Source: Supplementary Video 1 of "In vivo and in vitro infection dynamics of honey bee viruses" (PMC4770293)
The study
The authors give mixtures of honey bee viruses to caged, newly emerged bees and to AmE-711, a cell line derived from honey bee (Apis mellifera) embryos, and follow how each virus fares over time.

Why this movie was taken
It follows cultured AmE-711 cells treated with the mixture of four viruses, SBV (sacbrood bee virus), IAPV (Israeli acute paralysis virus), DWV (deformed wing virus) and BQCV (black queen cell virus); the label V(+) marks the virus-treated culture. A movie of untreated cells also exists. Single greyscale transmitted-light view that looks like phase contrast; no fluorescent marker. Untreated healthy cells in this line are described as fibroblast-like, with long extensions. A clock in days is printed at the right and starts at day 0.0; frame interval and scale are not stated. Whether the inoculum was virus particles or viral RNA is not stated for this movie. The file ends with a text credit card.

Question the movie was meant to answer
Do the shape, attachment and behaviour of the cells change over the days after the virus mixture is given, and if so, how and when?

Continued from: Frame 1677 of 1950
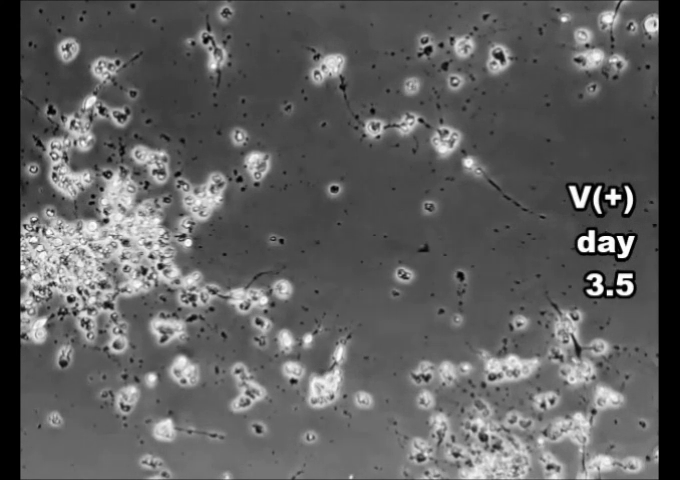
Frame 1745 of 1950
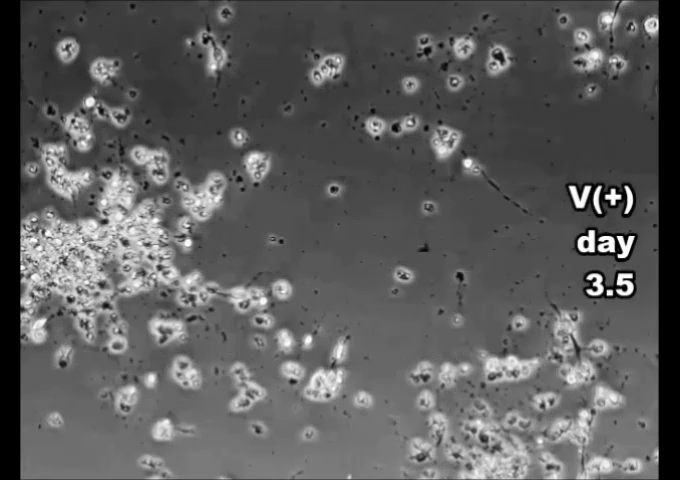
The remaining connections in the upper strand fail at day 3.5, leaving its round cells as separate islands. The beaded process between the upper clump and the next cells thins early, then disappears in a brief step, leaving a short dark stub that soon goes too. The link between the two round cells is lost at about the same time, and a compact dark body then appears between them. It could be the collapsed link or material pinched from a dying cell. The cells barely recoil, so these connections probably carried little tension and failed through continuing membrane and cytoskeletal decay.

Late in the interval, a thin process above the large colony disappears, and another, trailing from a rounded clump below it, shrinks to a pale remnant. The clump stays in place, so losing a process need not release the cells. The strand's beaded tail and the spindle bundle's remnant persist. No cell re-spreads; viral cause remains unproven.

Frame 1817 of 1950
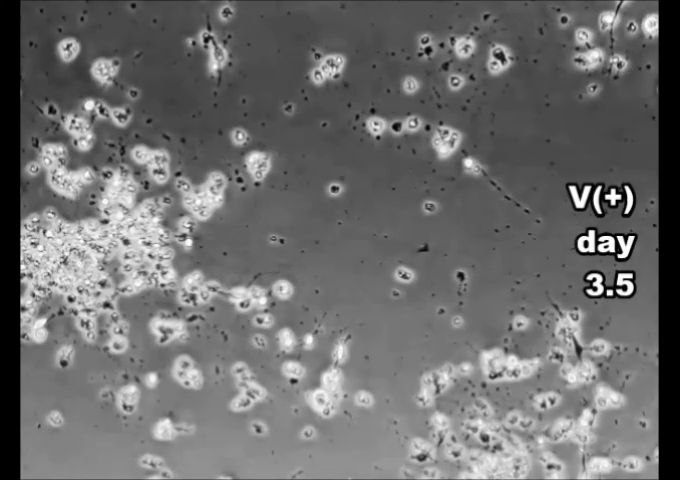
The loose clumps at the smaller colony's upper margin keep rearranging at day 3.5, while attachments elsewhere mostly hold. First, the elongated clump at that margin draws its pointed corner into a broad, rounded lobe. Soon after, the neighbouring rounded cells close the gap to a cell below them and become one curved cluster. With few substrate adhesions left, residual cortical tension and cell-cell sticking probably pull the dying cells together, although slight medium flow could also bring them into contact. Nothing suggests division, and fusion cannot be judged from touching outlines.

The spindle bundle's broad basal clump changes over the same early part of the interval, becoming two stacked, rounded masses under the narrow remnant, which stays anchored above. The beaded residue below the dark knob of the smaller colony's lost thread breaks down to fewer specks, consistent with continued membrane decay.

The strand's tail persists as separate beads. No cell re-spreads, and this late clumping does not identify the cause.

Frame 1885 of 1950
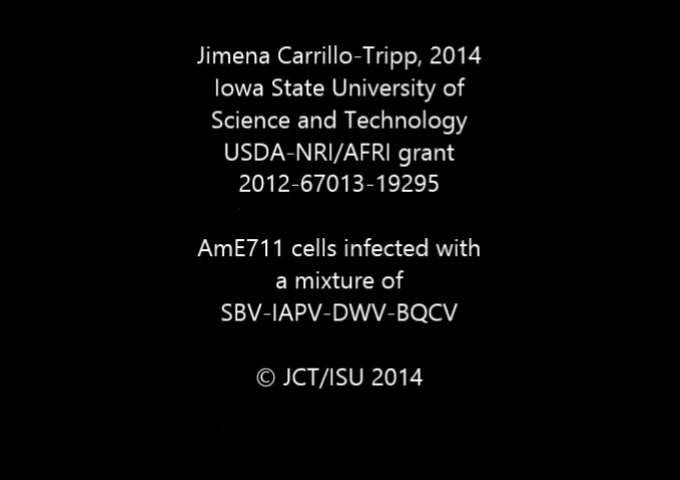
The culture's record ends here, at day 3.5: the credit card replaces the cells, so it shows no further biological change, and their disappearance is not lysis or detachment. In the last view, nearly all cells are rounded, clumped or reduced to fragments, with a few beaded or bare processes still stuck to the substrate.

Across the movie, single cells failed up to the day 0.5 reading, then widening numbers through day 1.0. The colonies broke up from day 1.5, and the last clearly spread cells failed by day 2.5, leaving mostly slow decay and clumping. Apart from one compact cell that thinned back into a spindle around day 1.0, no clear recovery was seen. This sequence probably reflects progressive loss of cytoskeletal support and adhesion, as expected of a cytopathic infection.

The untreated companion culture keeps its colony and long processes to its own day 3.5 reading, with only occasional cells rounding, so the collapse goes with the virus treatment rather than time in culture. Which virus did the damage is not visible. In other work this line is persistently infected with DWV, and IAPV had the replicative advantage in such a mixture (PMC7077248).

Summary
AmE-711 cells stay spread by anchoring long processes to the dish and to one another, with microtubules and actin presumably supporting them. At day 0.0, spindle and branched cells form taut strands and two dense colonies. By the day 0.5 reading, an isolated spindle cell has rounded up and a dark round cell has turned pale; two neighbouring processes then fail, while other cells still extend. By day 1.0, processes bead and break around the large colony and refractile spheres accumulate. At day 1.5 strands sever, both colonies lose crossing processes and the isolated sphere turns phase-dark, probably dead. Around day 2.0 several resistant cells collapse, and the three-pronged cell fails by day 2.5. Through days 3.0 to 3.5, residual threads decay and loose cells shift, swell or clump. Apart from one compact cell that thins back into a spindle near day 1.0, cells do not clearly recover. The untreated companion culture stays spread. This staggered sequence probably reflects progressive loss of cytoskeletal support and adhesion, as expected of cytopathic infection.

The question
Yes for whether and when; partly for how. Cells are spread in frame 61. Isolated losses appear by frames 305 to 421 (day 0.5), and process failure is widespread by frames 545 to 641 (day 1.0). Rounding and colony breakup dominate frames 749 to 885 (day 1.5), and late survivors fail in frames 1065 to 1257 (days 2.0 to 2.5). The clock steps every 224 frames, so about 19 frames make an hour if frames are evenly spaced. A measure of long dark processes falls by about half between the first half-day and days 1.75 to 2.0; in the untreated culture it shows no lasting fall to its day 3.5 reading. Attachment weakens, yet many rounded cells stay near their original places. The contrast ties the collapse to the virus treatment, with one culture of each shown. It cannot show which virus acted: the line is reported to carry DWV persistently, and IAPV to have a replicative advantage in such a mixture (PMC7077248). That needs measurements of each virus and a virus-free mock inoculum.

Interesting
1. Processes often hold for many hours, then bead or vanish within about an hour or less. This could mean a threshold failure of microtubules, adhesion or membrane tension. The abruptness is well supported; the mechanism is a guess. Live tubulin and actin labels, plus a microtubule-stabilising drug, could test it.

2. Rounded cells seem to end in different ways. The isolated cell rounds by day 0.5, stays refractile, then turns phase-dark within about 40 minutes at day 1.5; a lone round cell instead broadens by about three quarters in area in roughly a quarter of an hour at day 2.5. Condensation and swelling may mark different routes of death, perhaps leaving time for virus production beforehand. The order is clear for these cells; its generality and viral link are uncertain. Time-lapse with a membrane-impermeant dye and a viral RNA reporter could test it.

3. Two bridge processes and a spindle tip meeting at one bend fail in succession at day 0.5, while other cells hold until day 2.5. Failure might spread through altered tension or local virus transfer, or reflect chance differences in dose. Confidence in any spread is low; an isolated untreated cell also rounds up late, so some losses are background. Mapping failure times against chance, cutting single processes in uninfected cells, and staining each virus over time would separate these.

